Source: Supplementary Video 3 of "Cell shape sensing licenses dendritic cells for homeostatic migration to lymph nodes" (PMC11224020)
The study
The authors squeeze immature dendritic cells, grown from mouse bone marrow, to set heights (4, 3 or 2 µm) in a confining device, and ask how the cells and their nuclei respond to changes in shape.

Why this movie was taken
It is part of the characterisation of nuclei under the strongest confinement used, 2 µm. The cells were transduced with a lentivirus encoding GFP fused to a nuclear localization signal (NLS–GFP), shown in grey. The tag directs GFP into the nucleus, so the balance of signal between nucleus and cytoplasm reports how well the two compartments are kept separate. Two panels side by side show two different positions of the same condition; they are not a control and a treatment. Each frame is a maximum z projection of the GFP signal. The printed clock runs from 50 to 128 min over 40 frames, so about 2 min per frame if evenly spaced; whether zero is the start of confinement is not stated. No scale bar is visible in the frames seen.

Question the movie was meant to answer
How is the NLS–GFP signal distributed within cells confined at 2 µm, and does this change over time?

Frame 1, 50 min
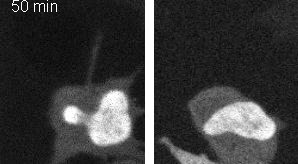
These immature dendritic cells normally patrol tissues by squeezing through narrow gaps, and the nucleus, their largest and stiffest organelle, must deform to let them through. Importins carry NLS–GFP through the nuclear pores, and the envelope, supported by the lamina, holds back whatever has been imported. Because GFP-sized proteins also leak and are re-imported, some cytoplasmic signal is expected even when the envelope is intact. In other confined cells, a rupture spills NLS–GFP into the cytoplasm within minutes, and repair followed by re-import restores the gradient. Flattening to 2 µm tests whether that barrier holds here.

At 50 min both main cells keep the compartments separate: NLS–GFP is concentrated in sharply bounded nuclei, with weaker signal filling the cytoplasm and, in one cell, a long thin process. That cell's nucleus is strongly deformed, with a round, very bright lobe joined to the main body by a dimmer neck. The lobe may be a chromatin-poor bleb, where GFP has more free volume, or simply a nuclear lobe pinched by the cytoskeleton. The other nucleus is a smooth, curved bean spanning its cell. A neighbour at the edge shows fairly even, brighter signal, possibly leaked reporter, but too little of it is in view to tell.

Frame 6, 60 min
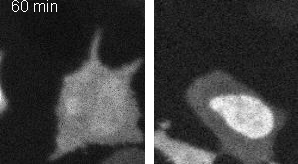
The nucleus of the cell with the pinched lobe has lost its barrier, most likely because its envelope ruptured. It held NLS–GFP through 56 min, at about three and a half times the cytoplasmic level; by 58 min the main body had dimmed sharply while the cytoplasm and processes brightened, and by 60 min the two were almost equal. Loss this fast points to a hole rather than slowed import. The reporter stays inside the cell, so the plasma membrane appears to hold. Mitotic breakdown is a less likely alternative in these largely non-dividing cells, and this one stays spread.

The lobe emptied later than the main body and is still slightly brighter, so the breach was probably in the main body, with the lobe draining through its narrow neck. That argues against the lobe being the rupture site.

The other main nucleus changes from a bean to a teardrop yet keeps its reporter, so deformation alone does not breach the envelope. More of its bright neighbour is now visible, with even signal and no nucleus in view. That could be leaked reporter, or simply the cytoplasm of a strong expresser whose nucleus lies outside the field.

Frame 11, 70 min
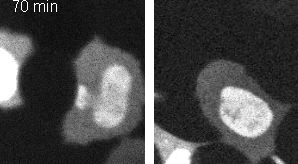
The ruptured cell has resealed its nuclear envelope and is pumping the reporter back in, so this breach was transient. The nucleus stands out again by 62 min, only about two minutes after near-equal signal, then gains contrast more gradually to about twice the cytoplasmic level at 70 min, still short of its level before rupture. Fast loss and slower recovery fit a hole that closes, followed by importin-driven refilling. In other cells BAF and ESCRT-III carry out such repair (PMC8657813); neither is labelled here.

The lobe refills alongside the main body and stays about a fifth brighter, so it shares in the recovery, through its own pores or the neck. Its small volume relative to its pore-bearing surface, or sparse chromatin, could explain the extra brightness. The cell meanwhile retracts its processes, and the lobe flattens against an indented edge, probably pressed by an unlabelled cell.

The other main nucleus rounds up and stays sealed, with dim patches that may be nucleoli. Its bright neighbour brings an intensely labelled nucleus into view while its cytoplasm stays as bright as before, which marks a strong expresser rather than a leaking cell. A thin strand runs from that neighbour's edge to the second cell by 70 min.

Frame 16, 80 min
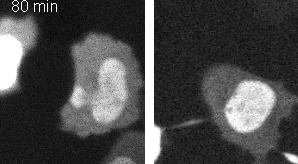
The same nucleus has lost its barrier a second time, so the first repair restored the compartments without protecting the envelope from failing again. Re-import kept building nuclear NLS–GFP until about 74–76 min. By 78 min the main body had dimmed abruptly while its own cytoplasm brightened, which is redistribution rather than bleaching. The nucleus never fully blends into the cytoplasm this time, and by 80 min it is already regaining contrast, suggesting a smaller or more quickly sealed hole, though two-minute sampling could miss the lowest point. Sustained flattening, a locally weakened lamina or actomyosin pressure could each favour repeated rupture; none is labelled here.

The lobe dims and recovers with the main body, so the two probably still share an interior through a neck too faint to see. This time their near-simultaneous loss does not locate the breach.

The other main nucleus keeps its reporter while rounding up and then becoming more angular, so under the same confinement, rupture differs between cells.

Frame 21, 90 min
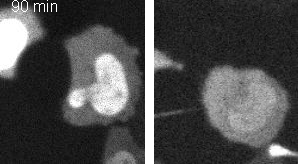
The second main nucleus, sealed until now, has also lost its barrier, so the two cells differ in when they rupture rather than in whether they can. It still held a strong NLS–GFP gradient at 82 min, about three times the cytoplasm, when one side had become indented. By 84 min its reporter was spread almost evenly through a brighter cytoplasm, with no clear nuclear outline. The indentation may reflect the load that broke the envelope. A fine filament from a very bright neighbour also reaches this cell's tail at 82 min, and its swollen tip abuts the cell from 86 min; neither coincidence shows cause.

Recovery is slower here than in the first cell: a faint nuclear region emerges only around 86–88 min and remains weak at 90 min. A larger hole, slower sealing or weaker import could each explain this. The cell draws in its pointed extensions and becomes rounder, perhaps through cortical contraction. The strand touching it from the other side does not brighten when its cytoplasm does, so that strand is not an open extension of this cell.

The first cell's nucleus refills steadily while its cytoplasm dims, fitting a second successful repair. Its neck becomes visible again from about 84 min, supporting a continuous interior between lobe and main body.

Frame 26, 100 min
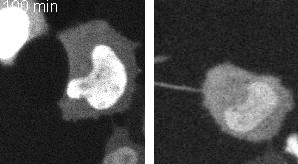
The second cell is rebuilding its nuclear barrier, so both ruptured nuclei have proved repairable under confinement. Its nucleus emerges from a nearly even signal as a kidney shape: the outline is readable by 92–94 min, and contrast then builds gradually to 100 min without a setback. That steady gain suggests the hole has mostly closed and that importins are outpacing leakage. The gradient is still only about half its level before rupture, and weaker than the first cell reached in a similar time, so slow import or a small residual leak remains possible. The nucleus keeps a deep indentation, with a GFP-poor patch of cytoplasm beside it at first; this may be the centrosome and Golgi, which often sit in such a hollow and exclude soluble protein. The very bright neighbour swings a broad body against this cell at 98 min and draws back by 100 min, without interrupting the recovery.

The first cell's nucleus keeps filling, with no third rupture. It curves more, while its neck shortens, broadens and brightens, drawing the lobe toward the main body. This strengthens the case for one continuous interior and suggests the pinch is easing.

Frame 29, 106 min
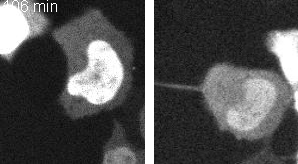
Both nuclei hold their repaired barriers through this interval, with no new rupture, so resealing can last under continued 2 µm confinement. In the second cell, NLS–GFP rises only slightly in the nucleus as the cytoplasm dims, sharpening the kidney outline. More than 20 min after rupture the gradient is still shallow, consistent with slow import or a small residual leak balancing much of it.

The first cell's nucleus is reabsorbing its lobe: the neck widens from 102 min, and by 106 min the lobe is a blunt arm of the main body. This fits a nuclear lobe released from a pinch, but does not exclude a chromatin-poor bleb, since in mouse fibroblasts about half of such blebs are also reabsorbed before mitosis, usually over hours (PMC13761373). Near-saturated signal hides small differences between lobe and body. The cell also extends a pointed corner, so it is still remodelling its edge, probably through actin, after two ruptures.

Very bright neighbouring cytoplasm, reduced to a thin wisp at 104 min, surges back along the second cell's flank by 106 min, so some cells remain motile here. This renewed contact has not disturbed the second cell's nuclear gradient.

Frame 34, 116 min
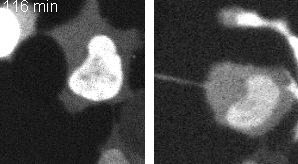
Both repaired nuclei keep their barriers despite further changes in shape. In the first cell, the old lobe merges into the main body by about 112–114 min, leaving a broad, rounded base, with no reporter spilling into the cytoplasm. The deformation present since the start of the movie is therefore reversible, as expected of shifting outside forces, perhaps actomyosin or pressure from neighbours, rather than a permanent scar in the envelope. At 116 min a shallow dent appears opposite the nucleus's older hollow and makes the far pole look knobbed, but the pole is no narrower than before, so this is a small contour change rather than a clear new pinch. The cell meanwhile sharpens its corners between hollowed edges without a clear gain in area, as if it stays anchored at the corners while its edges retract or are pressed by unlabelled cells.

In the second cell, NLS–GFP climbs slowly in the nucleus as the cytoplasm dims slightly. This continued gain weakens the idea that leakage was balancing import, and favours slow refilling of a closed envelope. The very bright neighbour extends, thins and retracts arms along this cell's flank within minutes, without upsetting its nuclear gradient.

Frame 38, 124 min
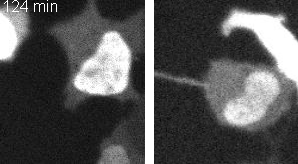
Both repaired nuclei stay sealed while their shapes keep changing. In the first cell, the dent near the far pole has already gone by 118 min, so it was fleeting; the older hollow on the nucleus's inner side then shallows, leaving a roughly triangular nucleus by 124 min, with no cytoplasmic brightening. Slow relaxation of a hollow this old, without rupture, fits shifting outside forces better than a fixed weak ring in the envelope. Dim patches inside become easier to see, probably nucleoli or dense chromatin that exclude soluble GFP.

In the second cell, NLS–GFP contrast still grows about 40 min after rupture, but now mainly because the cytoplasm dims while the nuclear level stays nearly flat. That fits continued import through a closed envelope, more slowly than in the first cell. Its nucleus now narrows into two lobes around the indentation, both holding reporter.

The very bright neighbour first shortens its leading arm, then pushes a broad body and a hooked arm forward by 122–124 min, as an exploring dendritic cell would. Its closer contact causes no visible leak.

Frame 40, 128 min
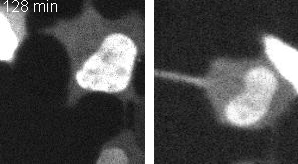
Both repaired nuclei end the movie with their barriers intact, about 50 min after the first cell's second rupture and 44 min after the second cell's only one. In the first cell, the nucleus broadens and rounds its narrow pole while three dim patches stay in similar relative positions and become clearer. That persistence favours nucleoli or dense chromatin over noise. In the second cell, the gradient barely changes, at roughly three-fifths of its level before rupture, and the two lobes remain joined, so refilling may be nearing a plateau.

The thin strand attached to the second cell thickens and becomes brighter than that cell's own cytoplasm by 128 min. It is therefore probably not this cell's process but one from the strong expresser now out of view, whose edge it came from, with bright cytoplasm moving along it. The very bright neighbour on the other side withdraws its hooked arm within four minutes, leaving a blunt point, so that advance was probably exploratory.

Across the movie, 2 µm confinement is accompanied by reversible loss of nuclear compartmentalisation, repeated in one cell. Two neighbours of the first cell show no visible leak while in view, so rupture is not constant. The later quiet could reflect adaptation or chance; two cells cannot distinguish these.

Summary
Dendritic cells separate nucleus from cytoplasm by importing NLS–GFP through nuclear pores and retaining it behind an envelope supported by the lamina. Under 2 µm confinement, both main cells lost this separation and then rebuilt it, the second only partly. The first cell, with a pinched nuclear lobe, held its gradient until 56 min. NLS–GFP spilled into the cytoplasm by 58 min, was nearly even at 60 min, and was visibly re-concentrated from 62 min. The same nucleus leaked again by 78 min and was regaining contrast by 80 min. The second cell kept its gradient through 82 min, leaked by 84 min, and refilled slowly, to about three-fifths of its earlier nucleus-to-cytoplasm ratio by the end. The speed of loss fits envelope rupture, and recovery fits resealing followed by importin-driven refilling, though neither the hole nor the repair machinery was labelled. Afterwards both nuclei kept changing shape without visible leakage to 128 min, the first reabsorbing its lobe. The cells and their neighbours also remodelled their edges and processes, so they stayed active throughout.

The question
NLS–GFP is mostly nuclear, with weaker cytoplasmic signal, but this distribution changes over time: it collapses abruptly and recovers over minutes to tens of minutes. The movie answers this clearly for these two cells. The first cell's losses show at 58–60 and 78 min, with recovery at 62–70 and from 80 min; the second cell's loss shows at 84 min, with recovery from 86–88 min. Opposite changes in nucleus and cytoplasm, with the reporter kept inside the cell, rule out simple bleaching. The movie only partly supports rupture as the mechanism, and cannot show that 2 µm caused it: there is no other height here, few cells, and two-minute sampling could miss brief leaks.

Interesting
First, the two nuclei refill at different rates: the first regains strong contrast, near three times the cytoplasm, within about 20 min of its second loss, while the second is only near twice more than 40 min after rupture. Hole size, sealing speed or import capacity could differ. The difference is clear, its cause unknown. Imaging BAF or ESCRT-III with NLS–GFP, plus photobleaching to measure import, would separate these.

Second, the first cell's lobe emptied after the main body at the first rupture, then later merged with it. A narrow neck may slow exchange within one nucleus. I am moderately confident; bleaching the lobe and measuring refilling from the main body would test this, with a lamin marker to outline the neck.

Third, leakage was uneven between cells and over time. Two neighbours of the first cell kept steady signal while in view, and neither main nucleus leaked after 84 min, although the first had ruptured twice and went on losing its lobe and its hollow. Differences in load or lamina, adaptation, neighbour contact or chance could explain this. Confidence is low; longer recordings of many cells, with lamin and myosin reporters and myosin inhibition, would distinguish these.

